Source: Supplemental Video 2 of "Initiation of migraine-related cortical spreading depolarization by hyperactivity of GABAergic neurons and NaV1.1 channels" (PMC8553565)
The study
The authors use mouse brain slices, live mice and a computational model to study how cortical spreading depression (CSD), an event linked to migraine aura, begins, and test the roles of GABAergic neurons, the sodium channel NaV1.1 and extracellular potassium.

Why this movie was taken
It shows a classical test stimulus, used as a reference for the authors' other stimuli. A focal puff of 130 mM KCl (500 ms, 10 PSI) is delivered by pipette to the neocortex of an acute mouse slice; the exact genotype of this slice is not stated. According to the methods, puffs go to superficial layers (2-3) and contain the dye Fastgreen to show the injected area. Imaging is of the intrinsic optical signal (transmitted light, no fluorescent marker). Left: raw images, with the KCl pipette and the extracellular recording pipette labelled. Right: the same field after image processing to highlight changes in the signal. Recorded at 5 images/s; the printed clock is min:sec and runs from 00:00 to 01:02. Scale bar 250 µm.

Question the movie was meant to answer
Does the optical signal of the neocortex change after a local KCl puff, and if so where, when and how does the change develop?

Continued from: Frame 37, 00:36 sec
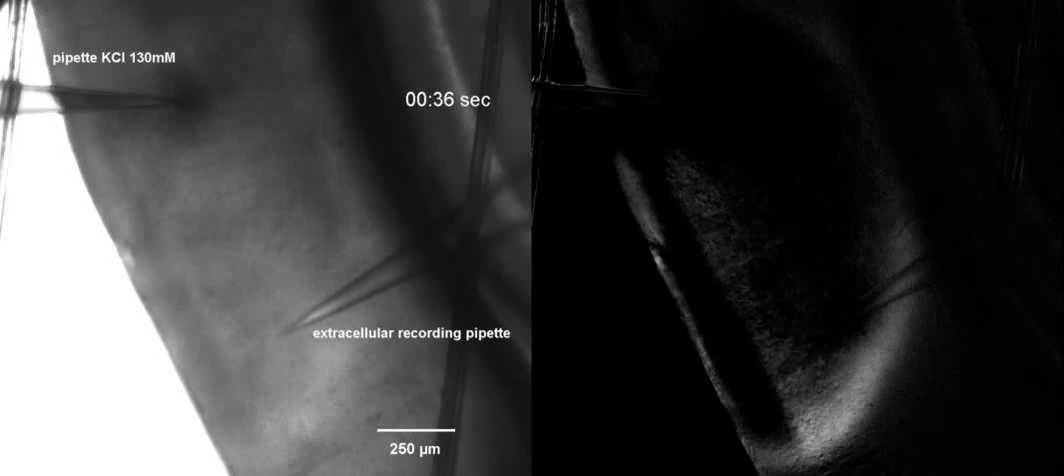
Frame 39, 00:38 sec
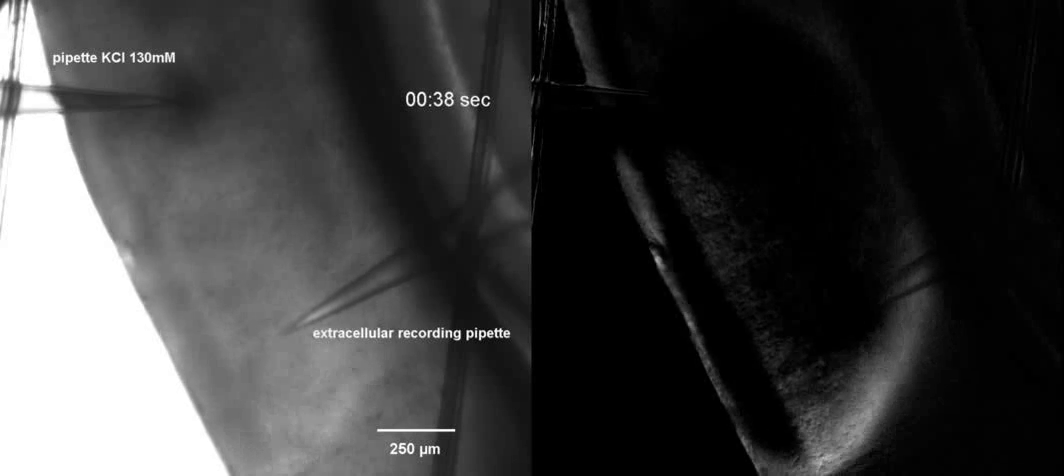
The wave is now probably running mostly beyond the imaged area, and the cortex in view is moving from recruitment into the late phase. The dark strip below the pia lengthens by another 60 µm or so in 2 s, and the superficial tissue beside its tip dims. The raw view also loses some of its raised light transmission there, as swelling eases or scattering rises.

The deeper limb still recruits, shifting outward by roughly 40–50 µm beyond the electrode shaft, while its inner edge fades by a similar amount. It therefore remains a travelling band, though dim and diffuse.

The crossed cortex has split into layers with opposite late responses. The subpial rim and a weakly textured band, probably layer 2/3, still transmit more light than before the puff, the band by about 5%. The strip between them transmits up to 13% less, and deep cortex about 2–6% less. Dark tissue is therefore past its baseline, not back at it, which points to added scattering rather than mere loss of swelling. The strip is already becoming less dark toward the KCl end, where it formed first.

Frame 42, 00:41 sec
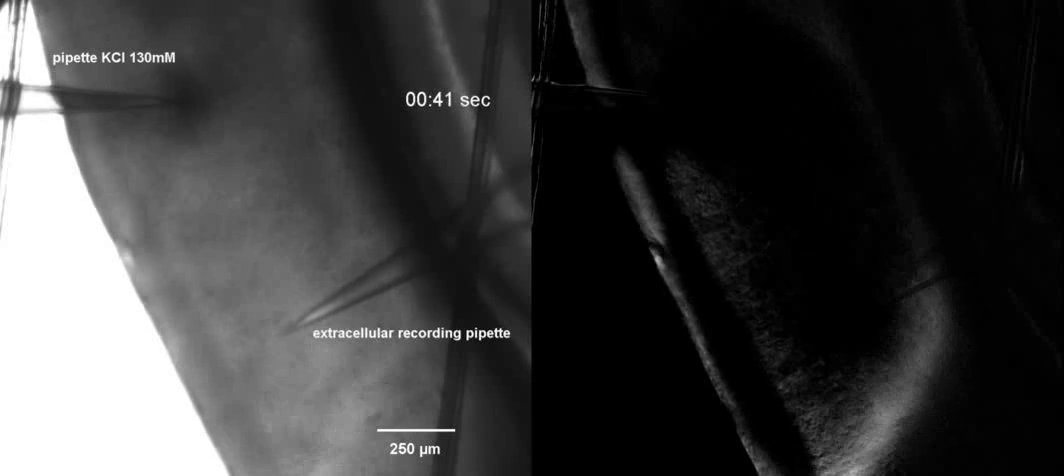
The wave is now leaving the imaged cortex, with only its deep limb still recruiting in view. The dark strip below the pia reaches the end of the field, so the superficial cortex here has all entered its late phase and this substitute for front speed is lost.

The deep limb shifts outward by only about 50–70 µm in 3 s, or 1–1.4 mm/min measured across the band. Along the cortex, however, it has kept pace with the superficial front: tissue 650 µm down responds about 6 s, and tissue 800 µm down about 10–12 s, after the superficial layers at the same level, with little change in that lag over nearly 1 mm. The wave thus travels as one tilted front, with superficial layers leading and deep cells recruited behind them. A deep lag has also been seen in other coronal slices (PMC5993812). Level with the electrode shaft the limb presses against the probable white matter and gains little, whereas further along, where grey matter remains, it keeps moving. Few somata and synapses beyond that border could sustain potassium and glutamate release.

The textured band beside the strip, probably layer 2/3, lengthens as the superficial crescent fades, so its lingering signal seems to be a residue of passage. Residual swelling is a likely cause, but says nothing directly about repolarization.

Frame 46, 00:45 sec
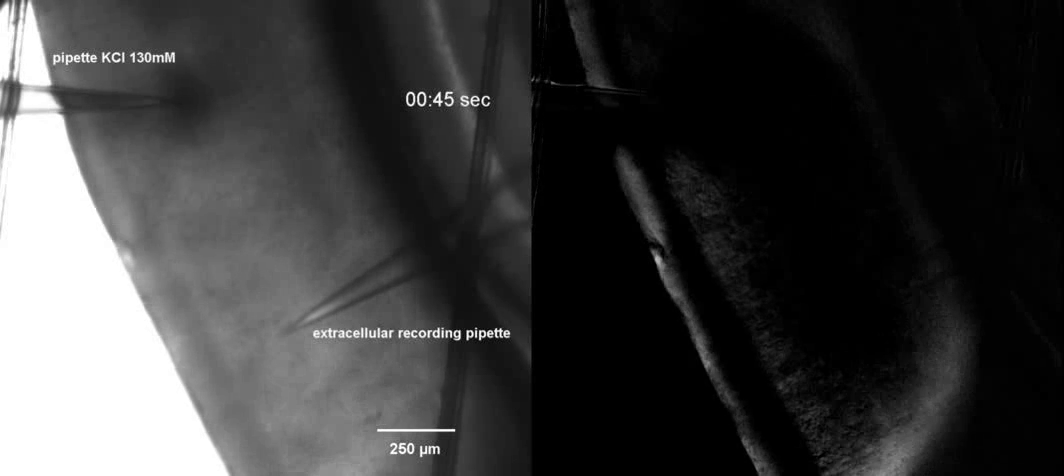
The wave's deep limb is still advancing toward the white matter through the last grey matter in view. Beyond the electrode shaft its outer edge gains about 60–70 µm in 4 s, roughly 1 mm/min across the band, while nearer the shaft it gains less. The inner side fades as the edge advances, so this is still a moving band. Its peak is dimmer than at 00:41, but part of that loss arises because less light passes through deep tissue: relative to its own baseline, it still transmits nearly 20% more, against about 25% before. Deep cells probably swell somewhat less or less synchronously.

Tissue that carried the brightest part of the limb has entered the late phase, and the raw view loses its raised transmission there. The superficial layers diverge in time. The textured band, probably layer 2/3, holds steady, whereas the subpial rim widens inward and brightens while the dark strip becomes narrower and less dark. Layer 1 processes are thus still changing some 20 s after the front passed, perhaps by a slow swelling that spreads inward. Brief flashes along the pia look like edge movement. No crossed cortex is recruited again, which fits refractoriness but does not test it.

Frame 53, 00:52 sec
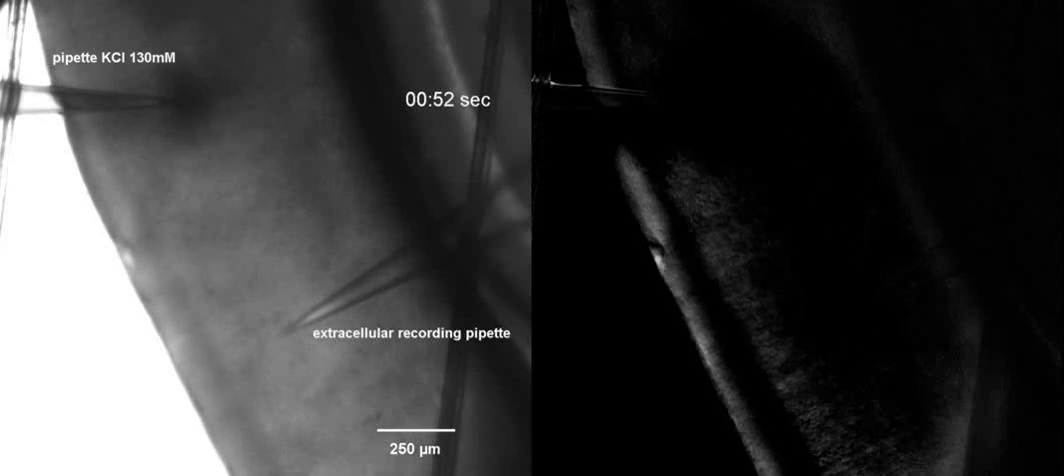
The wave's deep limb is fading in the cortex before the straight dark strand crossing the slice, probably an anchor thread, but it has now appeared on the far side. There, transmission rises from baseline at about 00:48 to some 5% above it, while the tissue just before the strand, which peaked at 00:48, is fading. The strand therefore hides part of the front rather than stopping it, and cells beyond it are being recruited in sequence. The brightest part still in front of the strand shifts outward by only about 90–100 µm in 7 s, roughly 0.8 mm/min across the band, as its inner side goes dark and swelling there probably eases.

In the superficial cortex, the textured band, probably layer 2/3, keeps its signal some 30 s after the wave began crossing nearer the KCl tip. The subpial rim does not simply persist: it grows brighter and wider, and the dark strip beside it keeps losing contrast, ending near its pre-puff transmission toward the KCl end. Superficial tissue thus changes optically far more slowly after the wave than it did when recruited. No second wave starts, although Fastgreen still marks the injection site.

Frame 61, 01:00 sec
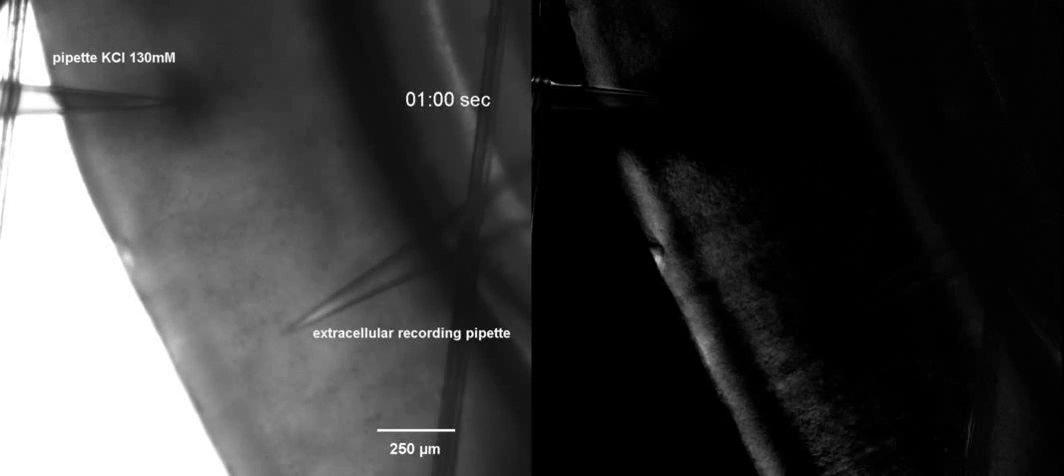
The wave is still moving through the deepest grey matter in view, although the cortex before the dark strand has entered its late phase. Just beyond the strand the signal grows to a peak near 00:56, with transmission about 11–12% above baseline, then fades. By 01:00 the brightest tissue lies roughly 100 µm further out and is some 8% above baseline. This ordered rise and fall, advancing about 1 mm/min across the band, shows recruitment continuing past the strand, with a weaker response as the wave nears dense fibres. Elsewhere along the white-matter border only a thin, dim line remains.

The textured band, probably layer 2/3, persists with little change. The subpial rim keeps brightening and widening, and the dark strip has narrowed further: near the KCl end it has risen above its pre-puff level, while level with the electrode it is nearly back to it. Cells there are probably still shifting ions and water, so this is not simple recovery. Most deeper cortex remains below its pre-puff transmission and shows no recovery. No second wave arises, so in this movie the single puff produced one propagating event that outlasted its trigger by more than 40 s.

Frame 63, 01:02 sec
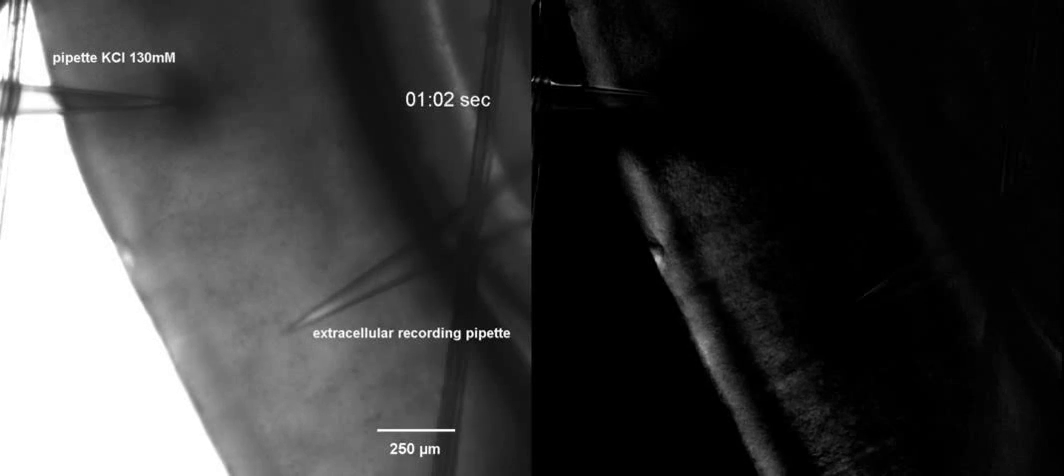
The cortex hardly changes over these last 2 s: the subpial rim and the textured band, probably layer 2/3, keep their signal, and a dim band, the last of the wave, still occupies deep cortex beyond the strand. No new front starts. The superficial tissue is still far from its pre-puff optical state 54 s after the KCl: near the KCl end the rim is about 16% and the band 6% above it, while most deep cortex is some 5–8% below. The strip between rim and band is no longer distinctly dark near the KCl, though it stays darker at the far end. Restoring ions and water is probably much slower than losing control of them. The faint return of the recording pipette's outline is again probably movement.

Taken together, the cortex responded about 2 s after the puff, beside the injected area, and then carried a sharp front through superficial layers at about 3 mm/min, easing slightly at the end. Deeper layers kept pace along the cortex but lagged by several seconds and responded more weakly. That sustained pace far from the KCl fits regenerative CSD rather than diffusion. Without the electrical trace, depolarization and repolarization remain inferred, and the movie ends before showing whether recovery is complete.

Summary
Neurons and astrocytes in this slice share a narrow extracellular space and normally keep its potassium low. Until the puff at 00:08 the cortex stayed at baseline. About 2 s later, tissue flanking the injected area, probably in layer 2/3, began to respond, and by 00:16 sharp fronts were moving out along the cortex in both directions. One left the field by about 00:18. The other travelled at roughly 3 mm/min, reached the recording pipette at 00:27–00:28, passed it by 00:30 and left near 00:36, slowing slightly to about 2.5 mm/min. A later, weaker deep limb was still advancing beyond a dark strand at 01:00.

The sustained pace far from the KCl fits regenerative spreading depression, in which depolarizing cells release potassium and glutamate that recruit their neighbours. Cell swelling probably raised light transmission at the front, by 20–28% in layer 2/3. Behind it the layers diverged: a strip about 100 µm below the pia and most deep cortex fell below their pre-puff transmission, a band in probable layer 2/3 stayed above it, and a subpial rim kept brightening.

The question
Yes: the neocortical optical signal changes after the puff, and this movie shows clearly where, when and how. The field is uniform at 00:00 and still unresponsive at 00:08 apart from the dye. The response starts at 00:10–00:11 beside the bolus and forms arcs with sharp fronts by 00:16. At 00:30 the front has crossed the recording site about 800 µm away, and at 00:38 mainly the deep limb remains, with layered changes lasting until 01:02.

The exact start is less clear, because Fastgreen masks the injected core. The movie only partly supports calling this spreading depression, since no electrical trace is shown; in similar slices the field shift came with the optical front (PMC12136302). Full recovery is not seen.

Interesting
1. The strip below the pia first brightened, then fell about 10–14% below its pre-puff level, starting some 4 s after the front. Loss of swelling alone would not overshoot, so scattering probably rose, perhaps from beaded apical dendrites. The cause is uncertain: optical changes and swelling can be separated in other work (PMC3430631). A strip between a bright rim and a bright band also appears in the authors' light-triggered wave without a puff, so KCl and dye are not required. Two-photon imaging of labelled dendrites and astrocytes could test the cause.

2. Deep layers lagged by about 6 s at 650 µm and 10–12 s at 800 µm, yet moved along the cortex at the same 3 mm/min. The front is thus tilted, with deep cells probably recruited behind the superficial layers; only its outward shift, 1–2 mm/min, is slow. Low transmission there exaggerates the dimness. Potassium electrodes and voltage imaging across layers, with puffs at different depths, would help.

3. The strip lost its darkness first at the KCl end, where it formed first, while the subpial rim brightened and widened toward it. Because tissue at that end rose above its pre-puff level, this is not simple recovery; a slow second swelling of layer 1 is one guess. The pattern is clear, the cause unknown. Longer recordings and partial Na+/K+-ATPase block could test it.

